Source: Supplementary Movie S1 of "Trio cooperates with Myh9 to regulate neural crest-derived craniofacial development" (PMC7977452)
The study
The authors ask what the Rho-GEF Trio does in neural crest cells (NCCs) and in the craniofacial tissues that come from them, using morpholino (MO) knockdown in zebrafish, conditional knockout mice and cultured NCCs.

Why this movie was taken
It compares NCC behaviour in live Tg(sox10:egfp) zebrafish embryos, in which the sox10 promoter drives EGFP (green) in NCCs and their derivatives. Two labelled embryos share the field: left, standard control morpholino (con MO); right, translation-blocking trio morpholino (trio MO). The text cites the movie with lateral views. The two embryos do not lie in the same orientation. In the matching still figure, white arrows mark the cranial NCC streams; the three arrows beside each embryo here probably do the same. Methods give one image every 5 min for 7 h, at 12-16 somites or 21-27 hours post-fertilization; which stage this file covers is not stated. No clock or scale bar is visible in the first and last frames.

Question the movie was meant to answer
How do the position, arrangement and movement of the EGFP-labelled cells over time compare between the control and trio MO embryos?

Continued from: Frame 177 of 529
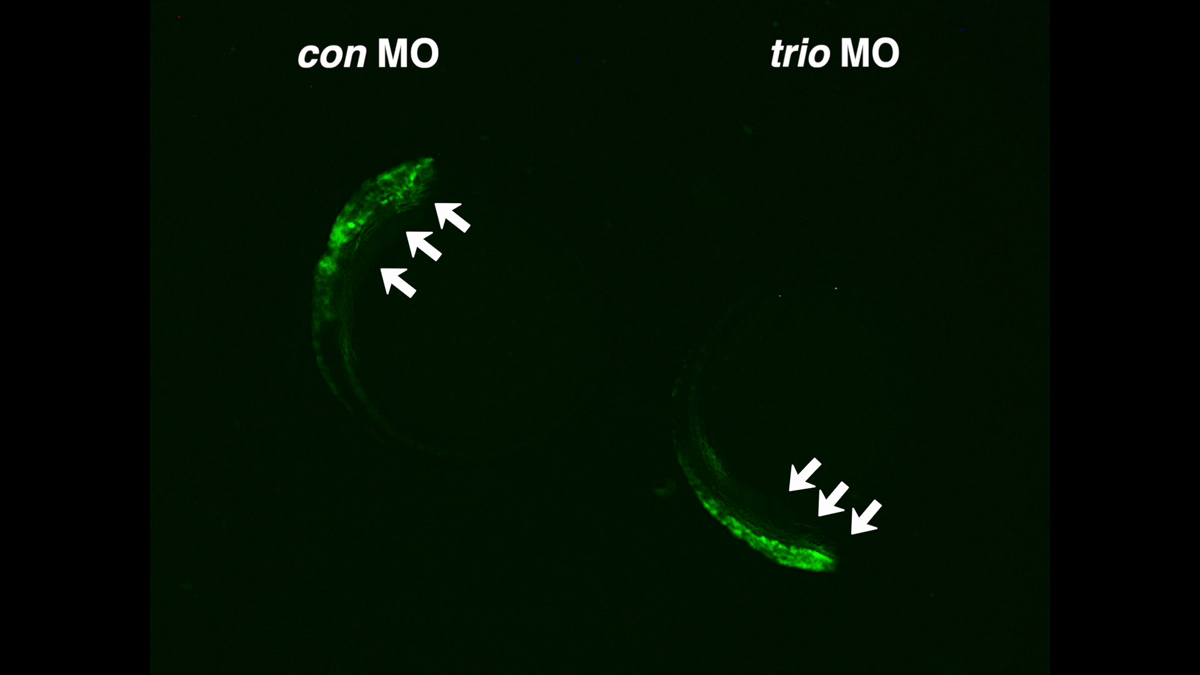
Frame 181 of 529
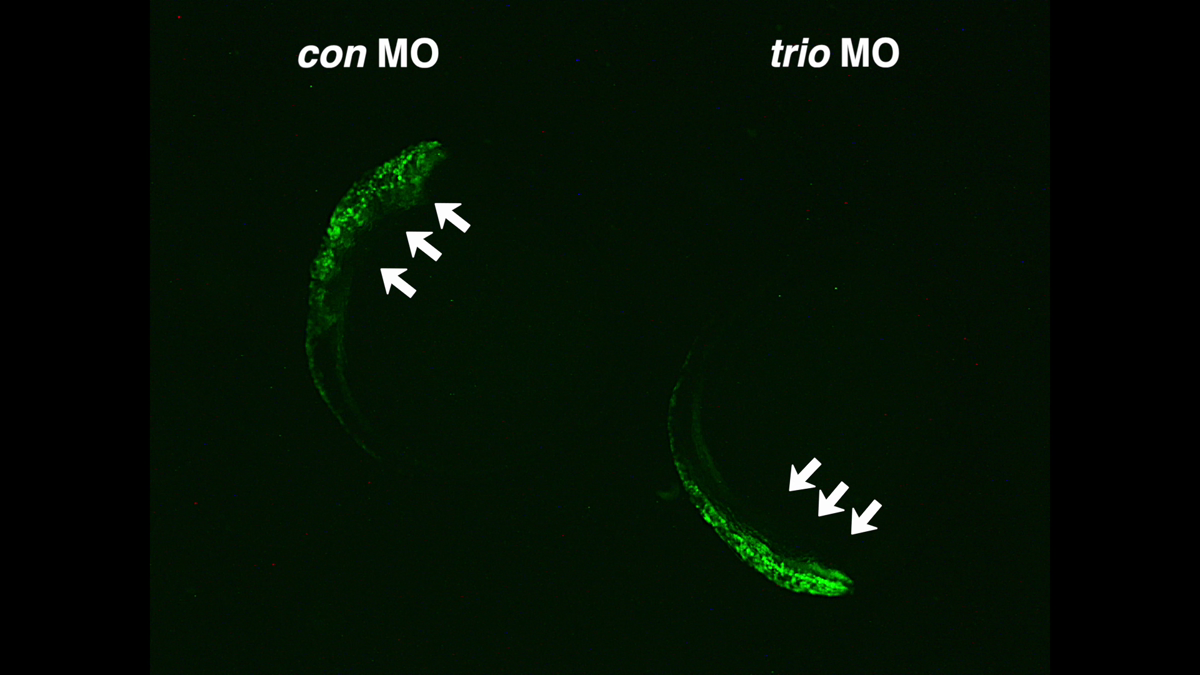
Cranial crest in both embryos is seen more sharply, and from a slightly different angle, after one abrupt step that carries head and trunk together away from the arrows. Crawling cells could not cover this distance in what is probably a single imaging interval, so refocusing with a roll or repositioning fits better.

The control's front group now appears as many separate cells, with a dimmer sheet on its yolk-facing side near the front arrow. This sheet could be crest already moving ventrally, or deeper cells newly in view. Behind the notch, dimmer crest also broadens toward the yolk.

The morphant's crest resolves into separate bright cells with dark spaces, so the tight packing I took from the previous frame was at least partly blur. Its front now shows a second, dimmer strip on the yolk-facing side, perhaps a short ventral extension or the opposite side's crest. Morphant cells therefore may have loosened too; the remaining difference is a narrower band, which orientation or delay could still explain.

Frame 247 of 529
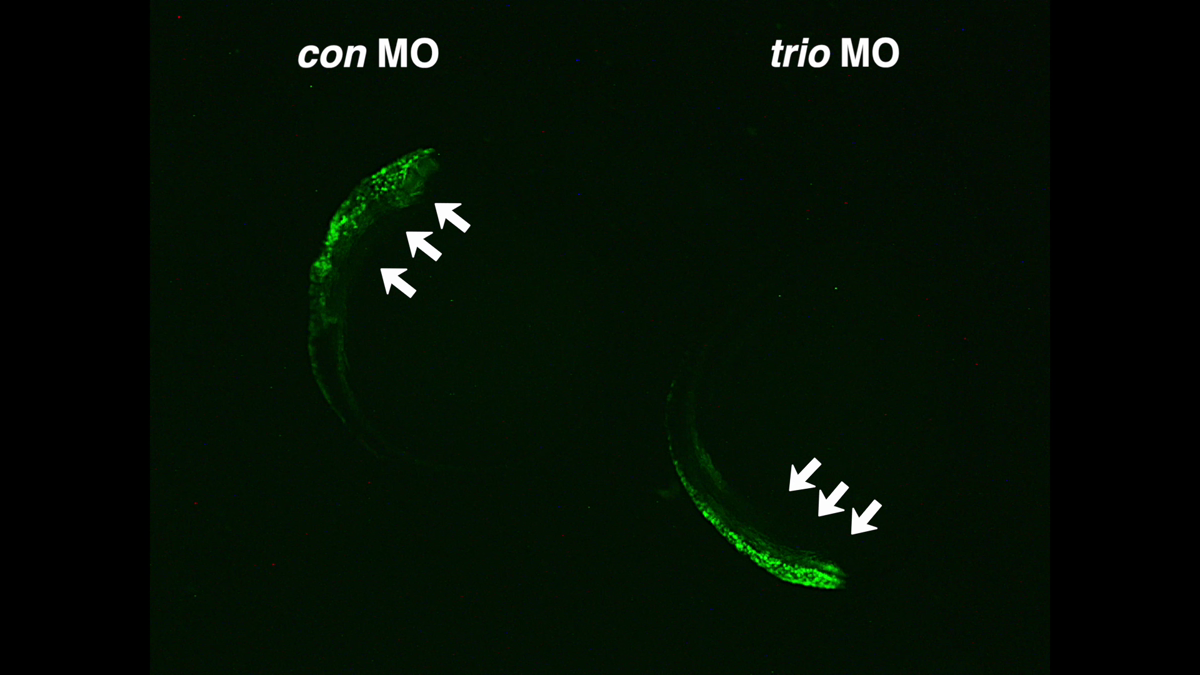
Cranial crest in both embryos keeps its basic layout while the visible bands slowly narrow, probably because the bodies drift through the focal level. Control and morphant lose labelled area and sharpness together and their trunk lines shorten, which neither cell migration nor EGFP loss would do in both at once.

In the control, the dim sheet near the front arrow persists as a rounded lobe, so it is a real feature and not a passing view. It does not reach farther toward the yolk; the widest part of the head band shrinks by about an eighth. The lobe could be crest spreading around the developing eye, as the most anterior crest does in zebrafish, although the eye is unlabelled here. The brightest cells still hug the dorsal side, and the group behind the notch narrows rather than forming a clear second stream.

The morphant's bright cells settle into a thinner, more even dorsal strip, with the short front extension still on the yolk side. Fine streaks lie beside it, but they run parallel to the body in both embryos and down the trunk, so they are poor evidence of leaving cells. The control band stays wider, which fits a need for Trio, but this interval does not show the difference growing.

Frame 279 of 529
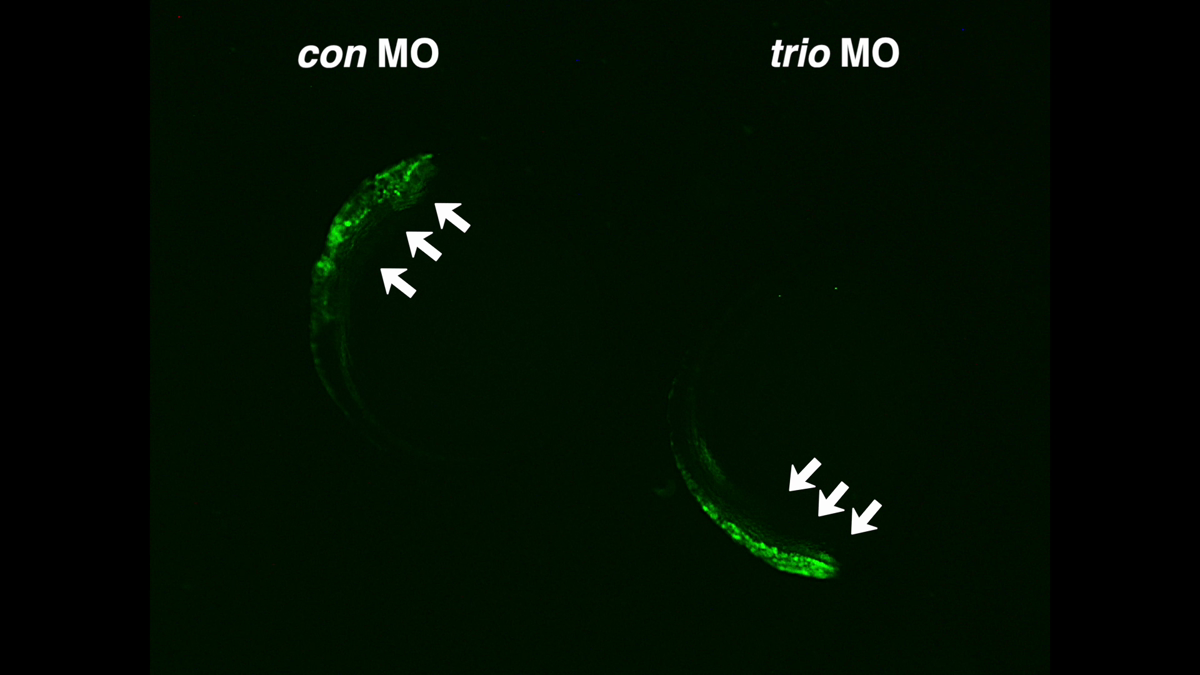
Both embryos continue the same slow narrowing, so cranial crest probably changes little and the bodies are still slipping out of the best focal level. Labelled area and sharpness fall in control and morphant together, and the trunk lines fade with them.

In the control, the rounded lobe near the front arrow persists, with a bright oblique row of cells crossing the front group and fine streaks along its yolk-facing edge. The lobe's reach toward the yolk is held, not extended. The dorsal edge looks thinner and patchier, but that comes with the loss of focus, so it does not show cells leaving. The textured fringe toward the middle arrow runs parallel to the body, as along the trunk, and is not a convincing second outgrowth. The notch persists, with compact bright cells beside it.

The morphant's crest draws into a narrower, coarser row of bright clumps, with the streaked fringe and the short front strip toward the yolk. Its outer edge drifts slowly toward the arrows as the whole band moves, so this approach is not crawling. The bright population stays dorsal. The contrast in width between the embryos remains, compatible with Trio promoting dispersal, but nothing here shows new movement in either.

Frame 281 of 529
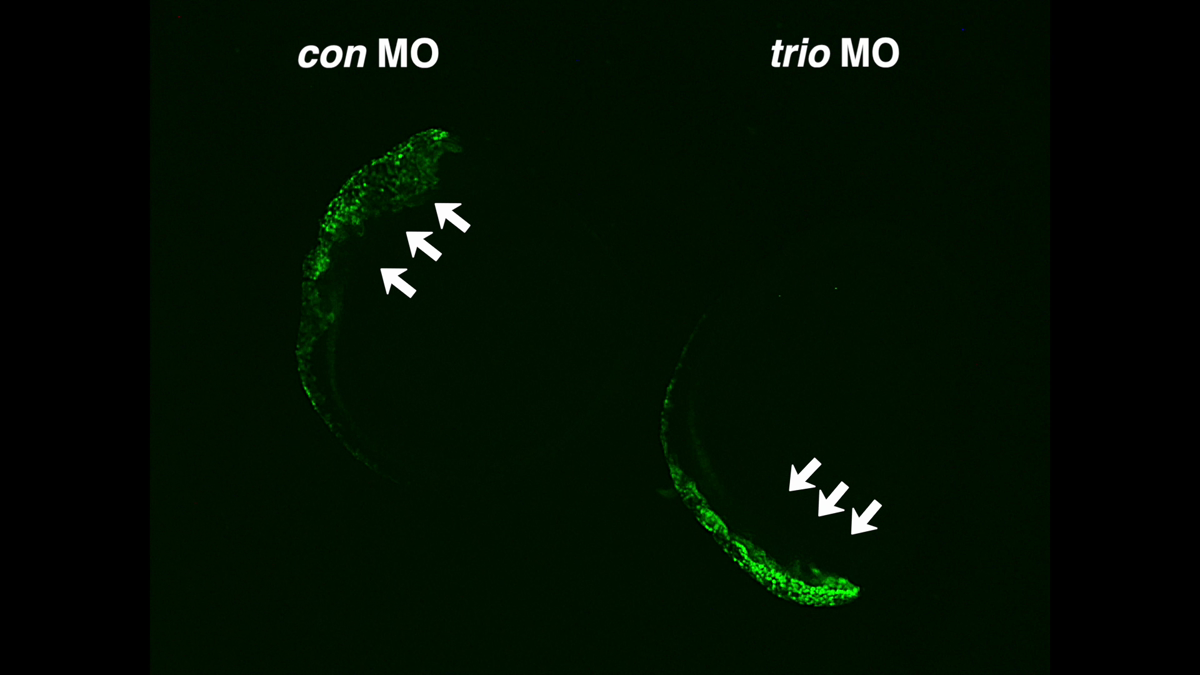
Cranial crest cells probably move little here; one abrupt step brings both embryos into sharper focus and carries head and trunk of each away from its own yolk, after which nothing visibly changes. Migration and new EGFP are both too slow to explain it, so the clearer trunk lines do not show fresh sox10 expression.

The sharper view resolves the control's front group into a broad sheet of small, separate cells, extending from the dorsal edge well toward the yolk near the front arrow. The sheet is about as wide as when the embryo was last sharp, so the ventral spread is real but the step does not show it advancing. A compact group beside the rear arrow is set off by a neck in front and a thin dark gap behind. The morphant's crest resolves into rounded, closely packed cells in a dorsal band, with only short, dim patches on the yolk side at the front. Farther back, its cells outline dark gaps beyond a narrowing, so its band is subdivided too.

The fine streaked fringes vanish in both embryos at once, as features of another focal level would. Sharp views of both embryos now show the control band about 1.4 times as wide. Reduced spreading without Trio fits, but orientation or delay remains possible.

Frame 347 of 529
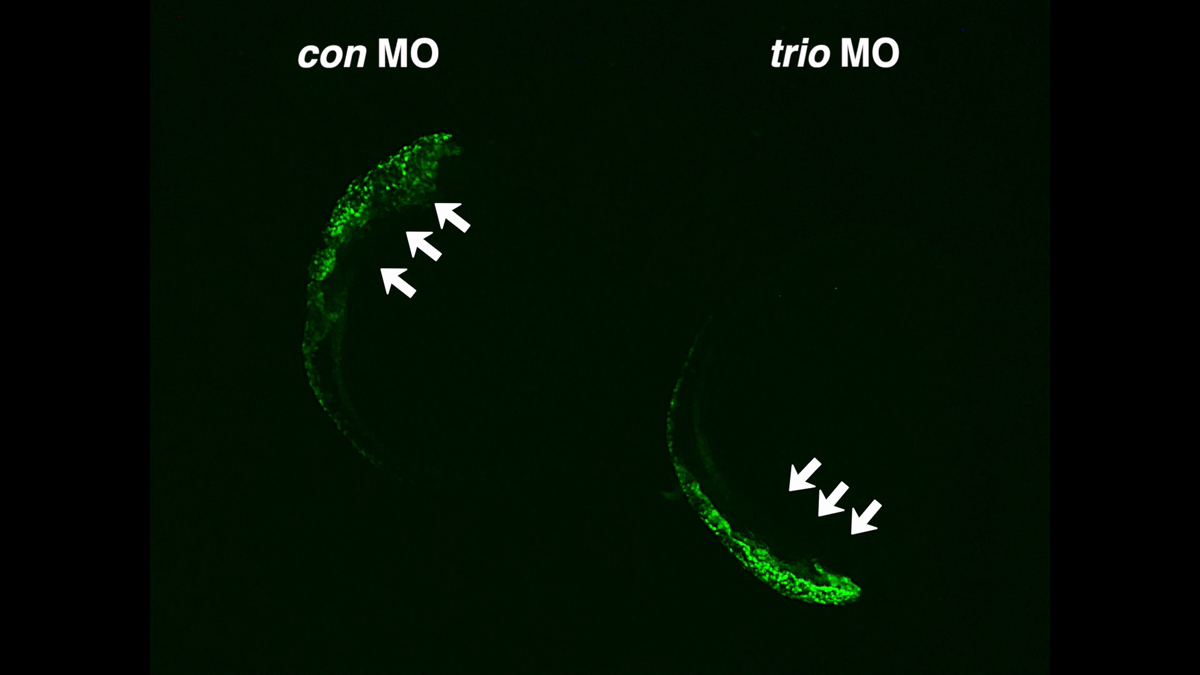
Cranial crest in both embryos is rearranging slowly, with no abrupt step and almost no movement of the embryos this time, so the small changes are more likely to be cells moving.

In the control, the front cells reshuffle, while the dimmer sheet near the front arrow persists and reaches about as far toward the yolk. Ventral spread is therefore held rather than clearly extended. The compact group beside the rear arrow gradually rounds up, still set off by the neck in front and the dark gap behind. Behind that gap, dimmer cells line up in a strand that curves toward the yolk around a dark oval space. It could be crest passing behind the unlabelled or weakly labelled ear, the usual route of the rearmost cranial stream, though a local fold could look the same.

The morphant's crest changes too: the dim patches on the yolk side of its front gradually join into a hooked strip around a dark space, and its front band widens by about a tenth. Some cells may be spreading around the unlabelled eye, so loss of Trio has not frozen them, although the opposite side's crest could look similar. Most bright cells stay crowded dorsally, some now aligned in rows. That fits reduced or delayed dispersal, with orientation still a confound.

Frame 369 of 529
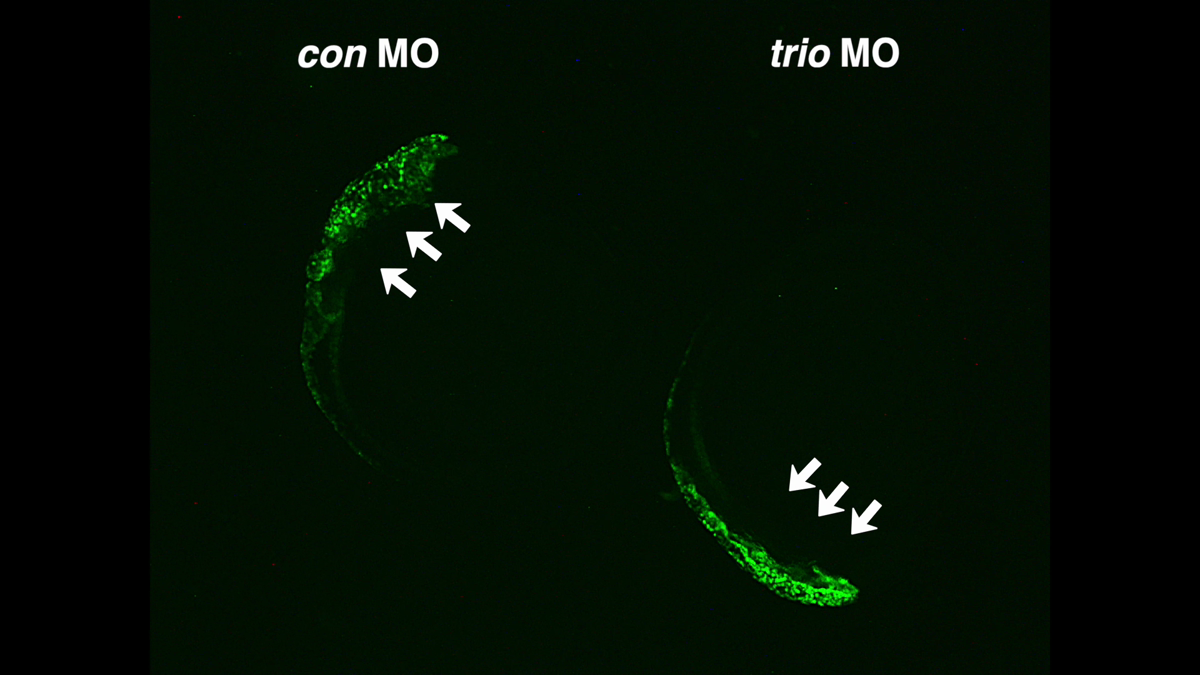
Control crest holds its distinct populations, with only slight drift of the embryo. The compact group beside the rear arrow rounds into a ball with a dimmer centre, between the long-standing neck in front and the dark gap behind. It could be the otic placode becoming a vesicle, since the placode also expresses sox10, or a compact crest group just ahead of the ear. The second fits the dark oval behind it, bordered by a curved strand of dimmer cells: that space could be the ear, which is only weakly labelled in one widely used sox10:EGFP line [PMC2601039], with crest passing behind it. In the front sheet, some cells line up in a curved strand with darker gaps around it, perhaps bordering the unlabelled eye, but the sheet does not clearly reach farther toward the yolk.

The morphant's crest changes less. The hooked front strip persists and becomes more beaded, which favours real cells over blur, but does not extend, while most bright cells stay packed dorsally. Reduced dispersal without Trio still fits, with delay or viewing angle possible.

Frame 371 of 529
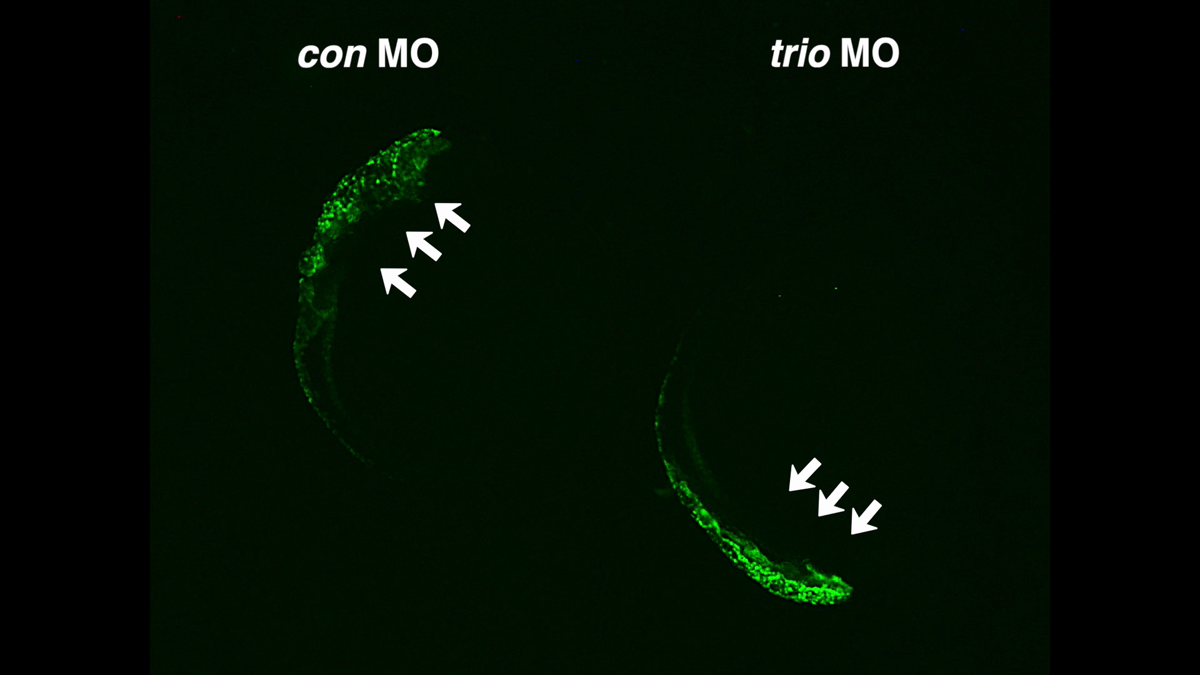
Cranial crest cells probably keep their places here, while both embryos are carried together in one quick step. Heads and trunks move in the same direction by a similar amount although the embryos face differently, so a shift of the mount or stage fits better than crawling, growth or refocusing, and the control's retreat from its arrows is not crest moving back dorsally.

In the control, the compact group by the rear arrow shows a beaded rim around a dim centre, which could be an otic vesicle or a hollow-looking crest group, and slightly changed focus may help reveal it. The curved strand and separate cells of the front sheet persist, with thin streaks near its yolk-facing edge that could be elongated cells. The sheet reaches no farther ventrally relative to the head. The dimmer strand behind the compact group still curves around its dark space.

The morphant keeps its crowded dorsal rows and short hooked front strip. Farther back, cells outline small dark gaps, one of which could be its own ear. The contrast in spread persists but does not grow, so this interval adds little about Trio.

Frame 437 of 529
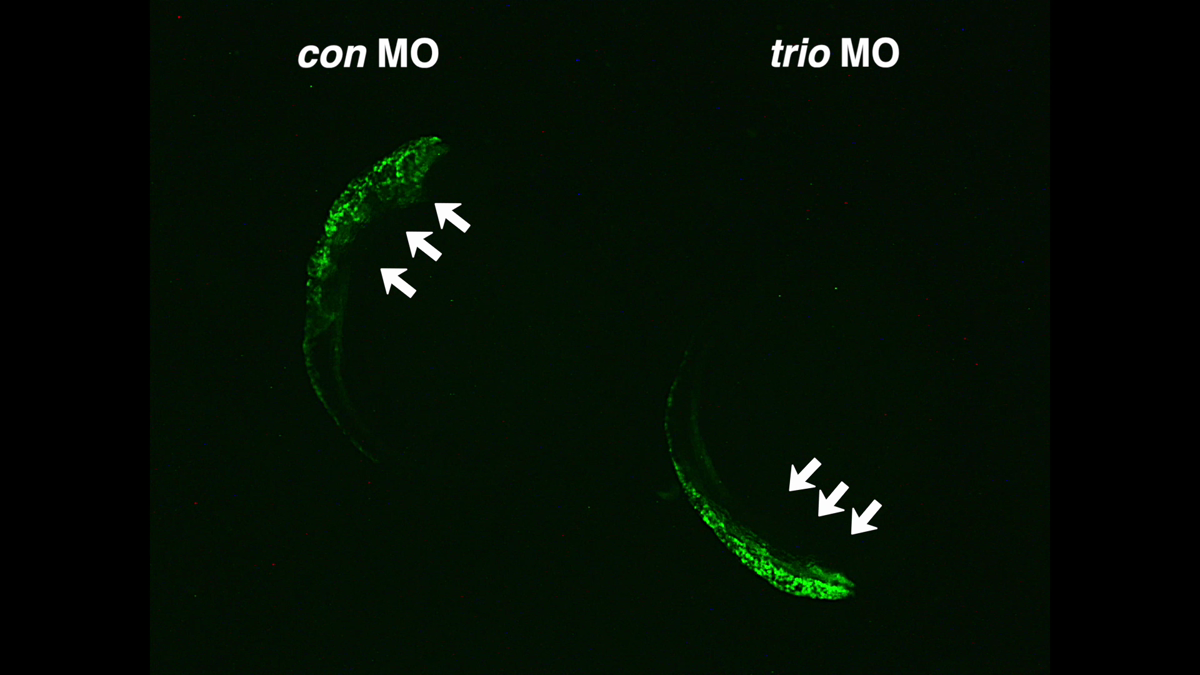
Cranial crest probably rearranges only slightly here, while both embryos drift slowly toward the arrows and lose some sharpness. Heads and trunks move together, so the approach is not ventral crawling.

In the control, the front sheet keeps its ventral reach, but its yolk-facing cells dim and smooth out while bright cells remain along the dorsal side. The group by the rear arrow loses its clear rim and dim centre. An otic vesicle would not disappear, so a changing focal plane is more likely, and the ear reading remains tentative.

The morphant's crest gradually becomes a more continuous, densely packed dorsal band. The dark gaps farther back close up, weakening my suggestion that one was its ear. The hooked front strip softens, and fine streaks return beside it, as they did before the last refocus. They therefore probably lie at another depth and are not new migration. The narrower morphant band persists without a clear stream, consistent with impaired or delayed dispersal but still confounded by orientation.

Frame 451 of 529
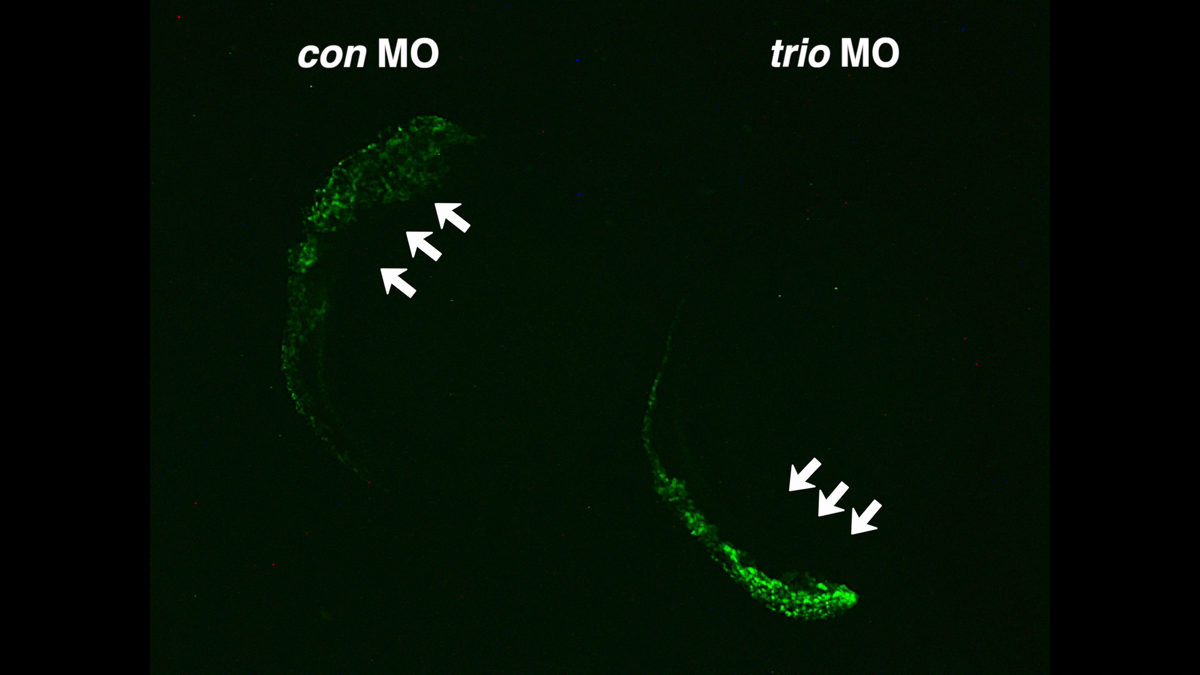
Cranial crest cells barely move for most of this interval. Then one abrupt step probably brings another depth of both embryos into focus. Both curved outlines widen and lengthen at once, with head and trunk ends spreading apart, which a simple stage shift would not do but a new plane or roll through a body wrapped around the yolk could. The longer trunk lines are therefore not new sox10 expression. Control signal falls by about a third in the same step, far too fast for sox10 shutdown or EGFP decay, while the morphant's total barely changes.

At this level, control crest again forms a broad mesh of small, separate cells reaching toward the front arrow, and the compact group by the rear arrow stands apart, so neither had been lost.

The morphant's crest resolves into a long front group and two smaller clusters behind, divided by narrowings. The continuous band I described last time was therefore partly a depth effect, and crest without Trio is also subdivided, though one cluster could be ear. The fine streaks vanish again. Its front cells remain crowded with little ventral spread, which fits impaired or delayed dispersal more than failed patterning, with orientation still a confound.

